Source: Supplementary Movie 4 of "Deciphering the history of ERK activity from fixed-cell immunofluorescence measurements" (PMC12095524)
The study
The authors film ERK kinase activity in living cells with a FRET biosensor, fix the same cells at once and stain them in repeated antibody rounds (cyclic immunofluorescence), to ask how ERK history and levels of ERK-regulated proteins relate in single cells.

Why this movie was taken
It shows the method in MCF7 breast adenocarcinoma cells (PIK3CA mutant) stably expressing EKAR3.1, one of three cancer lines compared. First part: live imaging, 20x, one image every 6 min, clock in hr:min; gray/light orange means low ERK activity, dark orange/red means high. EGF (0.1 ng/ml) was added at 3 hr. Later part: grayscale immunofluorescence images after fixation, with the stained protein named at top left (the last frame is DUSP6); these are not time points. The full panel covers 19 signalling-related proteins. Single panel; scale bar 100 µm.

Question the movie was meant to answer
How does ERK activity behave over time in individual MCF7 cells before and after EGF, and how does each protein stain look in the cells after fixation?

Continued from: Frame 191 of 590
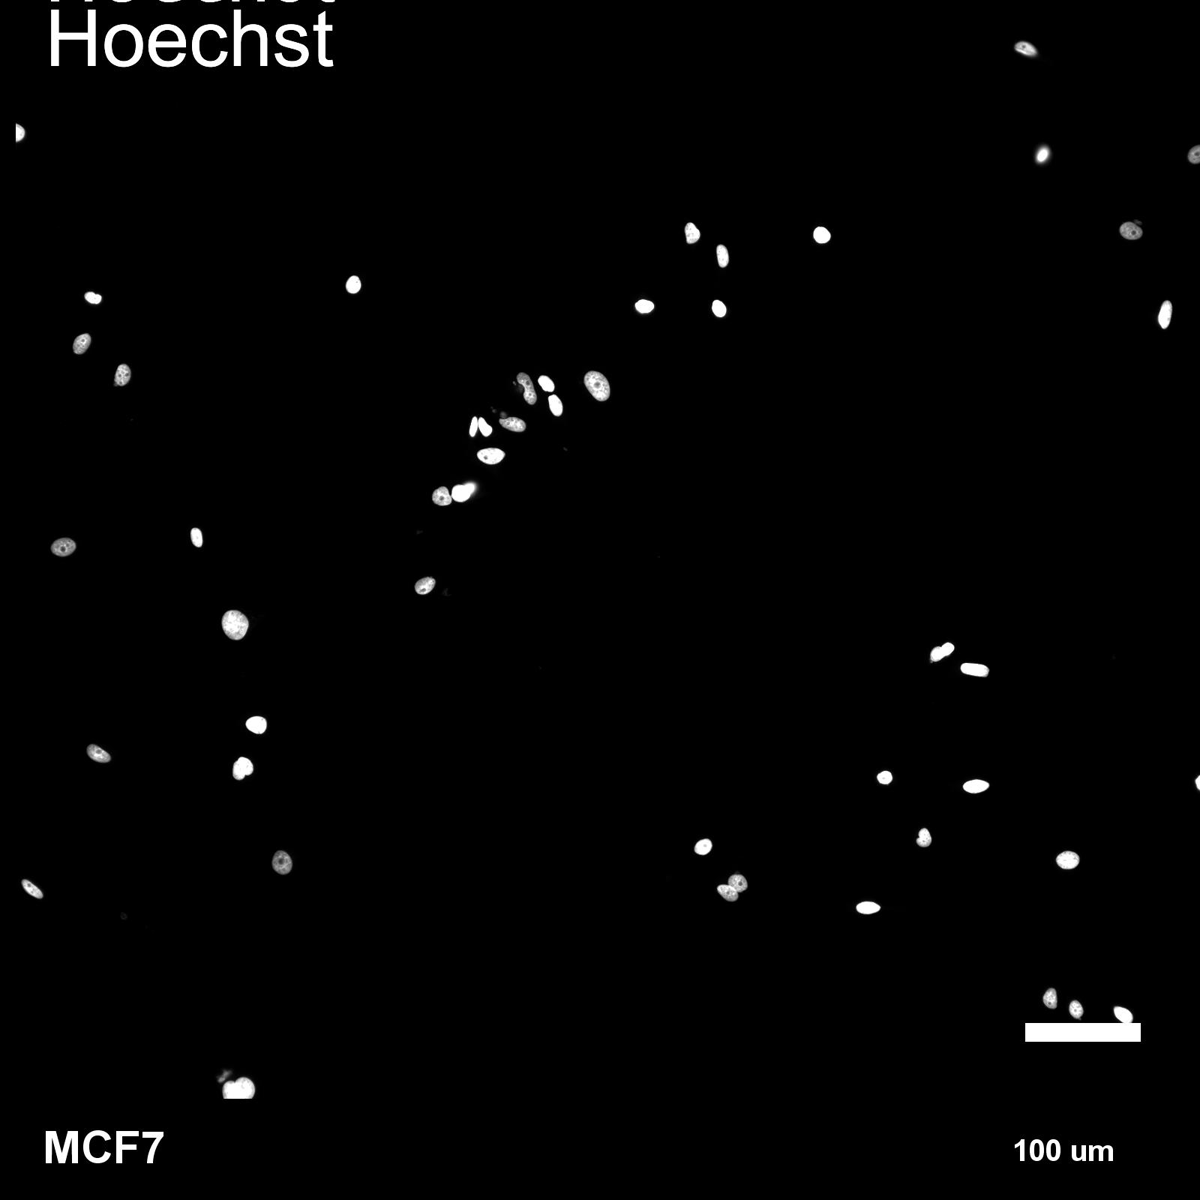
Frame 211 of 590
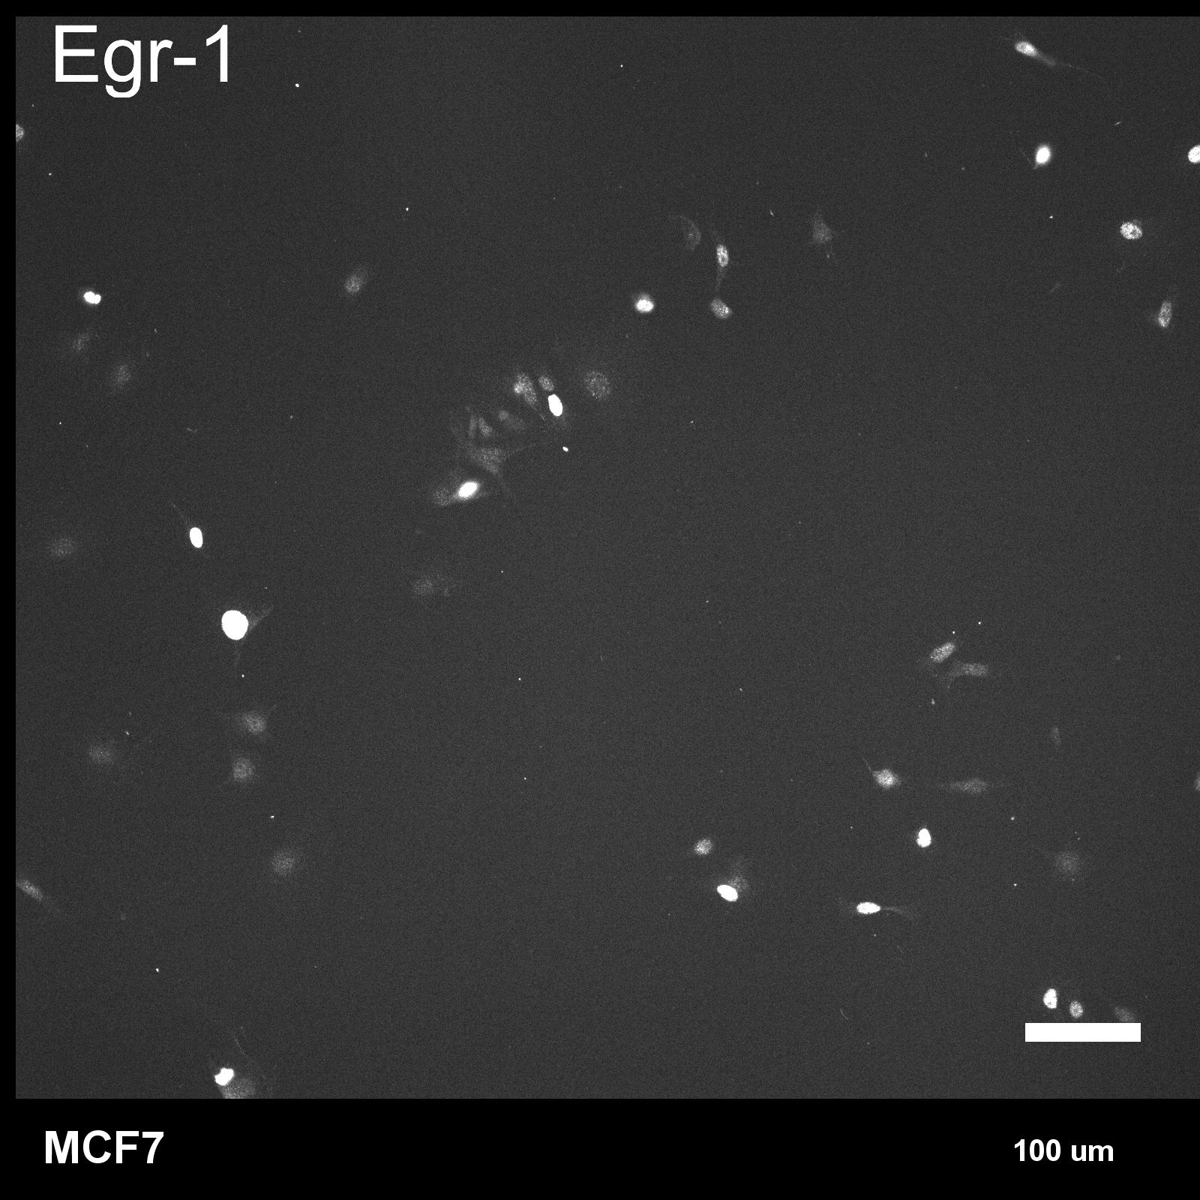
Fixed MCF7 cells carry very unequal amounts of Egr-1, a transcription factor encoded by an immediate-early gene that ERK induces, largely through ELK1 and SRF. Egr-1 is strong in roughly a dozen nuclei, including the large one on the left, while many others are barely above background. In other systems Egr-1 mRNA and protein turn over within about an hour or so, so high staining probably reflects ERK activity shortly before fixation, rather than the 3:00 EGF surge.

Neighbours differ sharply: in the touching pair at the lower centre, one nucleus is intense and the other faint. Many Hoechst-bright nuclei have little Egr-1, so DNA density or general nuclear stickiness cannot explain the pattern. Unsynchronised ERK pulses could, as could differences in transcription or Egr-1 turnover. The few matched cells are mixed: the large left nucleus held steady moderate EKAR3.1 activity for hours and a slender cell above it climbed from about 14:00 to 17:30, and both are Egr-1-rich, but one central nucleus is equally rich despite low activity, and a steadily active cell lower on the left has little. Recent ERK level alone therefore does not predict Egr-1 here.

Faint cell bodies and thin processes show around some nuclei, but none where the weak lower island lay, which supports its detachment over selective display.

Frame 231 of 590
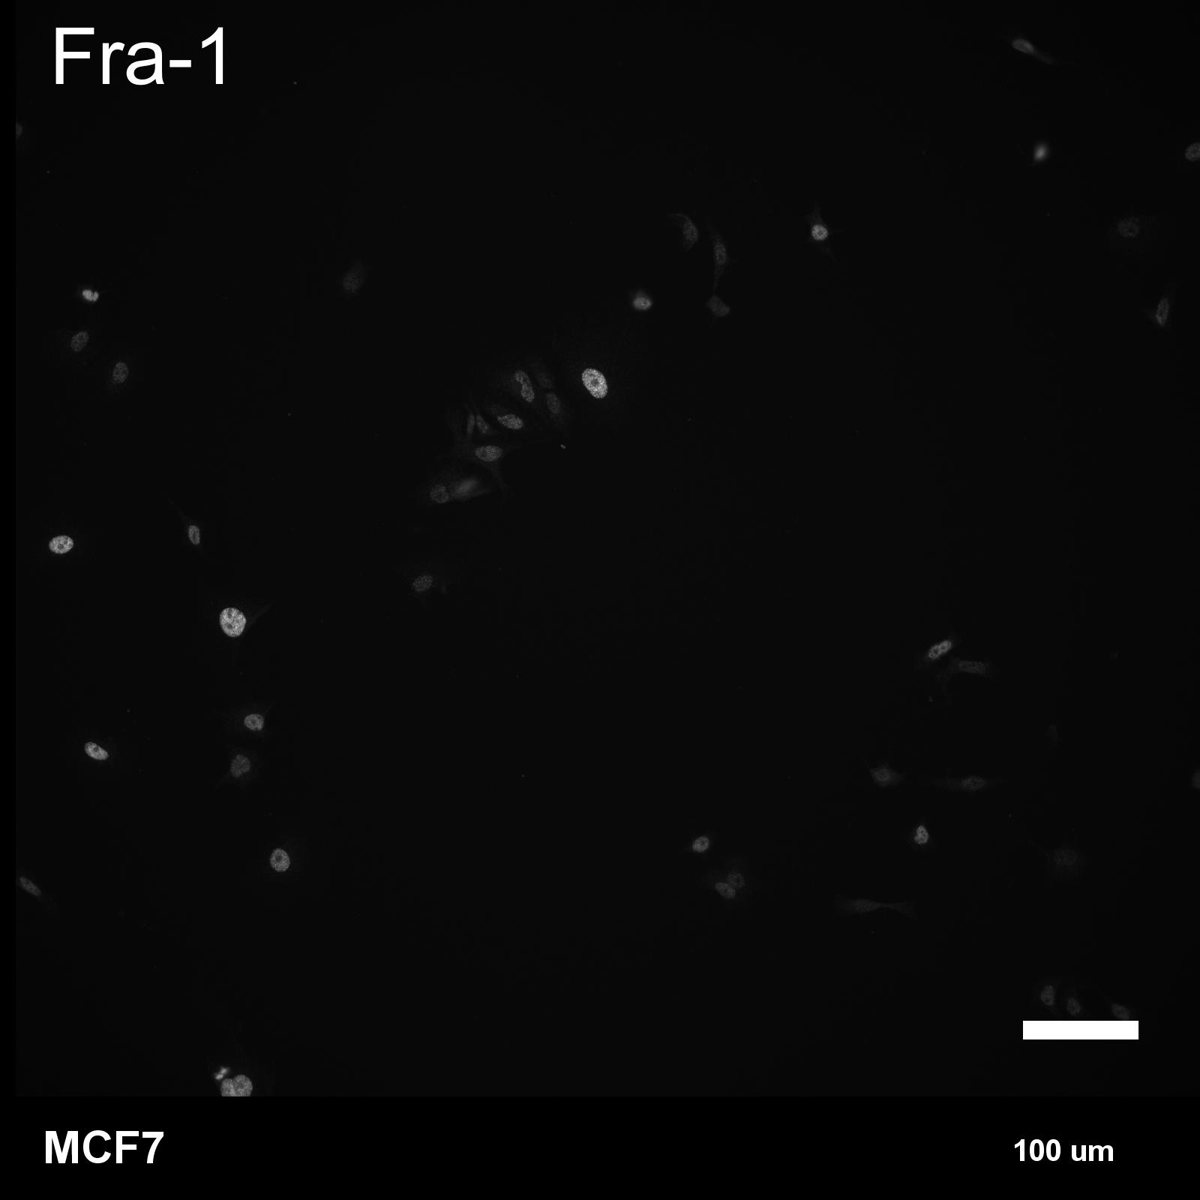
The same fixed MCF7 cells carry Fra-1 in a different pattern from Egr-1, so two ERK-regulated transcription factors do not give the same reading of a cell. The large left nucleus, whose EKAR3.1 reading was steady for hours, is strong for both. However, the nucleus just right of the central cluster and several along the left are among the highest for Fra-1 despite faint Egr-1. Conversely, a spindle-shaped lower-right cell and two central cells with intense Egr-1 have little Fra-1, and the touching lower-centre pair, so unequal for Egr-1, is weak in both.

In other cells, ERK both induces Fra-1 and phosphorylates it, slowing its degradation, so it accumulates over hours. Egr-1-high, Fra-1-low cells may therefore have activated ERK only recently, and the reverse may retain Fra-1 from earlier activity. The live record cannot settle this: the nucleus right of the cluster and its Fra-1-rich, Egr-1-poor counterparts on the left had no reporter-positive precursor, and one matched central cell with intense Egr-1 showed only small late fluctuations rather than a clear pulse. Other AP-1 inputs or cell state could also explain the mismatch. Dark spots inside many nuclei, likely nucleoli, fit a nucleoplasmic factor. Display scaling differs, so only rankings are comparable.

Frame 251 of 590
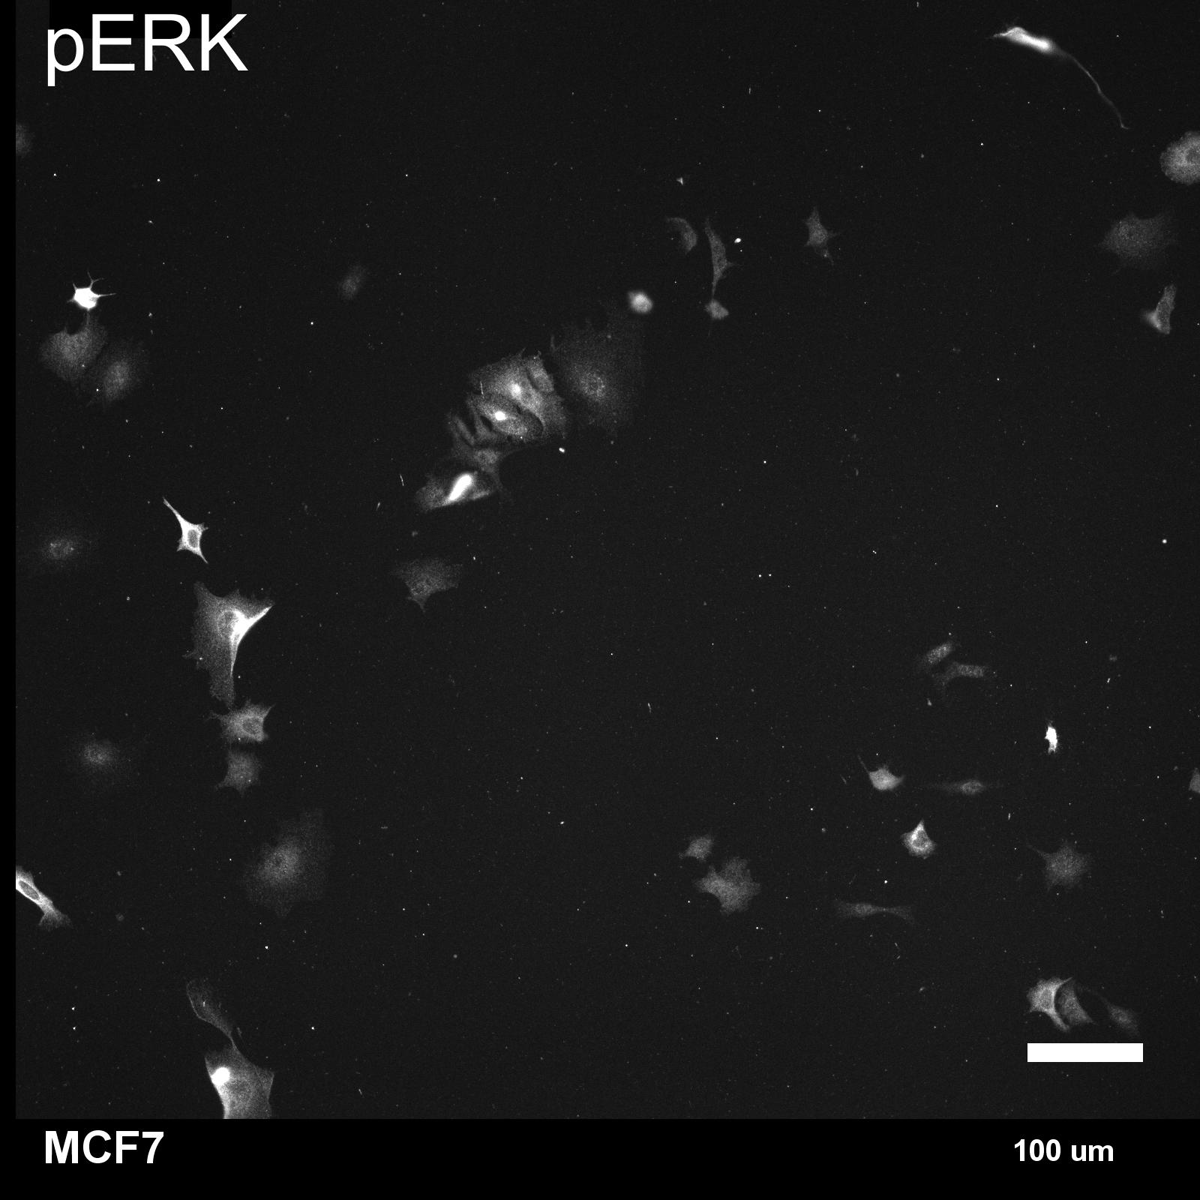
Fixed MCF7 cells hold phosphorylated ERK, the form activated by MEK, throughout their bodies rather than only in nuclei. Phosphatases typically remove these phosphates within minutes, so pERK should report activity at the moment of fixation, whereas Fra-1 integrates over longer times.

The two indeed diverge. The Fra-1-rich nucleus right of the central cluster lies in a broad, weakly pERK-positive cell, and two Fra-1-high cells on the left are also faint. This would fit Fra-1 retained after earlier activity, but these cells left no EKAR3.1 record, so it remains a guess. The Egr-1-high, Fra-1-low spindle cell is faint too, so if ERK activated it recently, the pulse had probably already subsided.

The strongest pERK is in small, compact or process-bearing cells, several with a darker nucleus inside bright cytoplasm. Cytoplasmic MEK and ERK anchors could explain this, but greater cell thickness or nonspecific antibody binding could too. A tiny intense body on the right has almost no Fra-1 and no visible Hoechst, so it is probably a cell fragment or remnant rather than an intact cell.

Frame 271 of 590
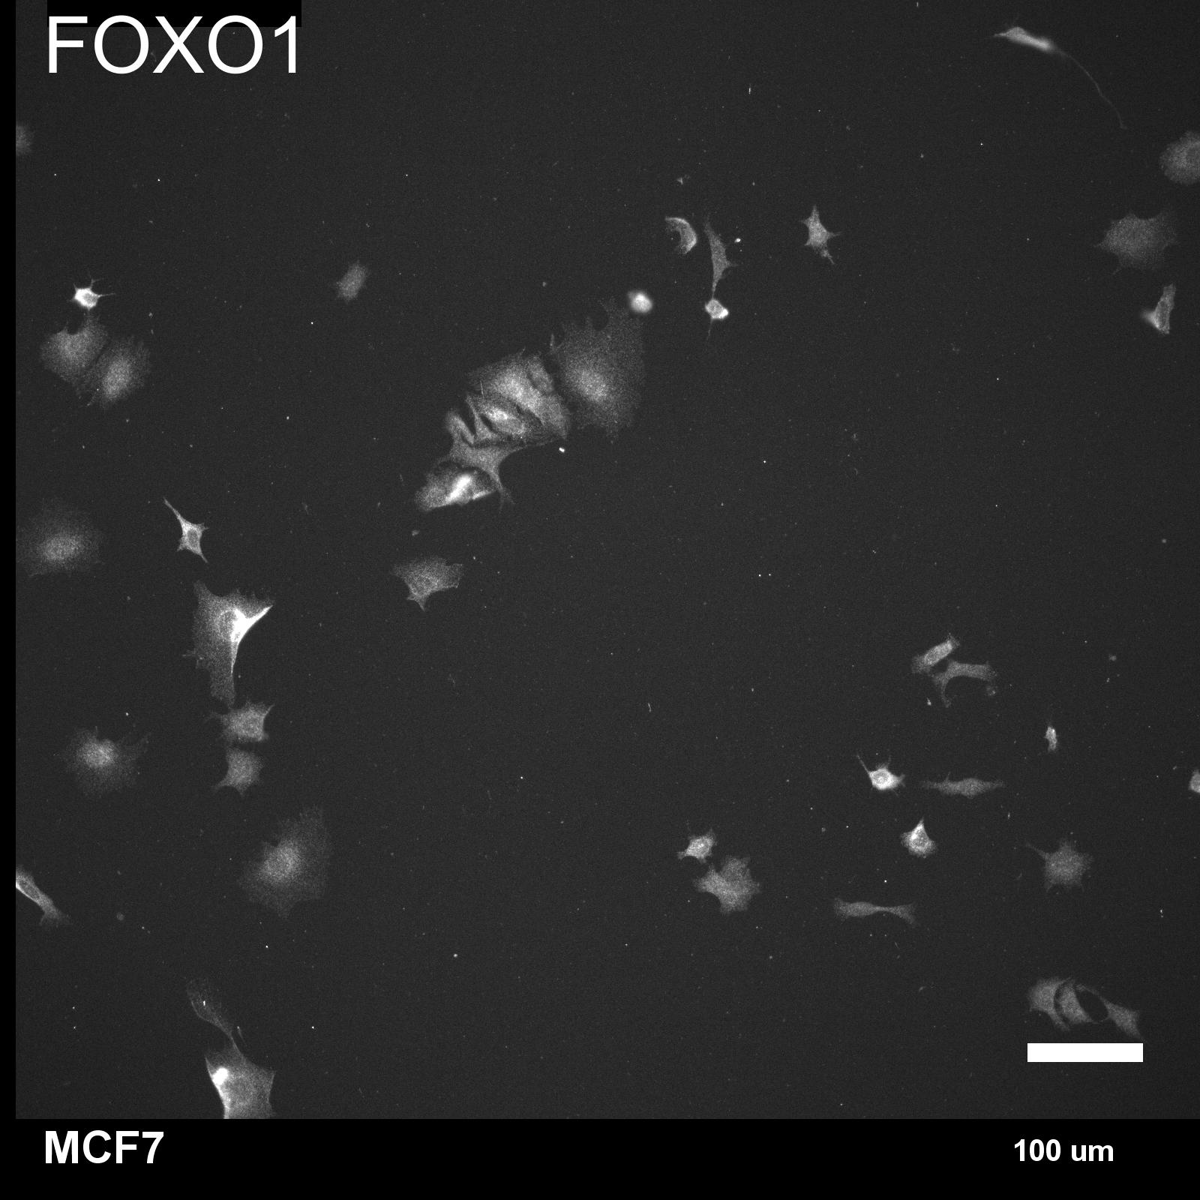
The fixed MCF7 cells keep FOXO1 largely spread through their bodies, without the sharp nuclear enrichment seen for Egr-1 or Fra-1. Active AKT phosphorylates FOXO1, which 14-3-3 proteins then hold in the cytoplasm, so this fits the PI3K arm staying on in PIK3CA-mutant cells. A small lower-right cell has a darker nucleus inside a bright rim, as exclusion predicts. Broader cells, including the one right of the central cluster, are brighter in the middle, where some nuclear FOXO1 or simply greater thickness could contribute.

FOXO1 also varies less between cells than pERK, although the display scaling differs. The process-bearing left cell, the round body above the cluster and the elongated streak at its lower end stand out in both stains, so thickness or nonspecific binding probably contributes there. In contrast, the small spiky left-hand cell and the tiny right-hand body lose much of their prominence, suggesting that their pERK signal was not explained by thickness alone.

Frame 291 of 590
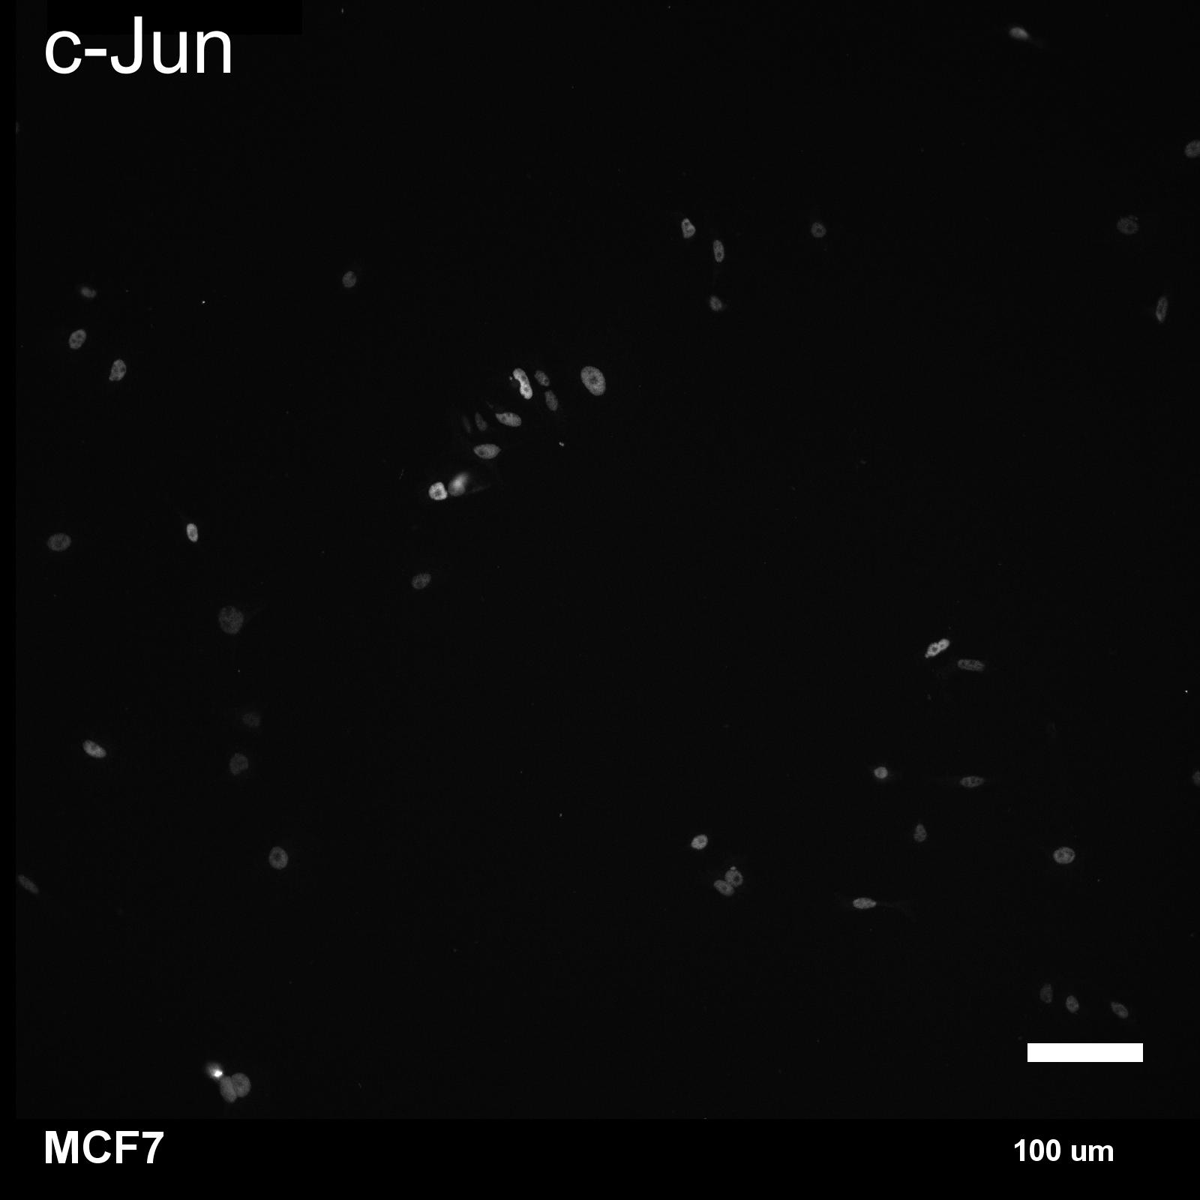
The fixed MCF7 cells concentrate c-Jun in their nuclei, unlike the diffuse FOXO1, as expected for a DNA-binding AP-1 subunit; dark, probably nucleolar spots remain. Nearly all attached cells carry some, but amounts differ. An elongated nucleus in the central cluster and a compact one at its lower end are among the strongest, while the large left nucleus, strong for Egr-1 and Fra-1, is weak.

c-Jun can pair with Fra-1, and their levels partly agree: the nucleus right of the cluster is fairly rich in both. The mismatch on the left suggests separate control. In other cells, JNK, c-Jun's own promoter activity and protein turnover shape its level alongside ERK. The touching lower-centre pair, so unequal for Egr-1, has similar c-Jun, probably reflecting slower or less ERK-dependent regulation.

The round cell above the cluster, which had a nucleus, strong Egr-1 and strong FOXO1, now leaves no trace at all, so it has probably washed off between stains rather than lacking c-Jun; a weakly attached, dying or rounded cell would do this. Absence in one stain therefore need not mean absence of the protein. A tiny intense spot at lower left may compress the display, so overall dimness does not mean low c-Jun.

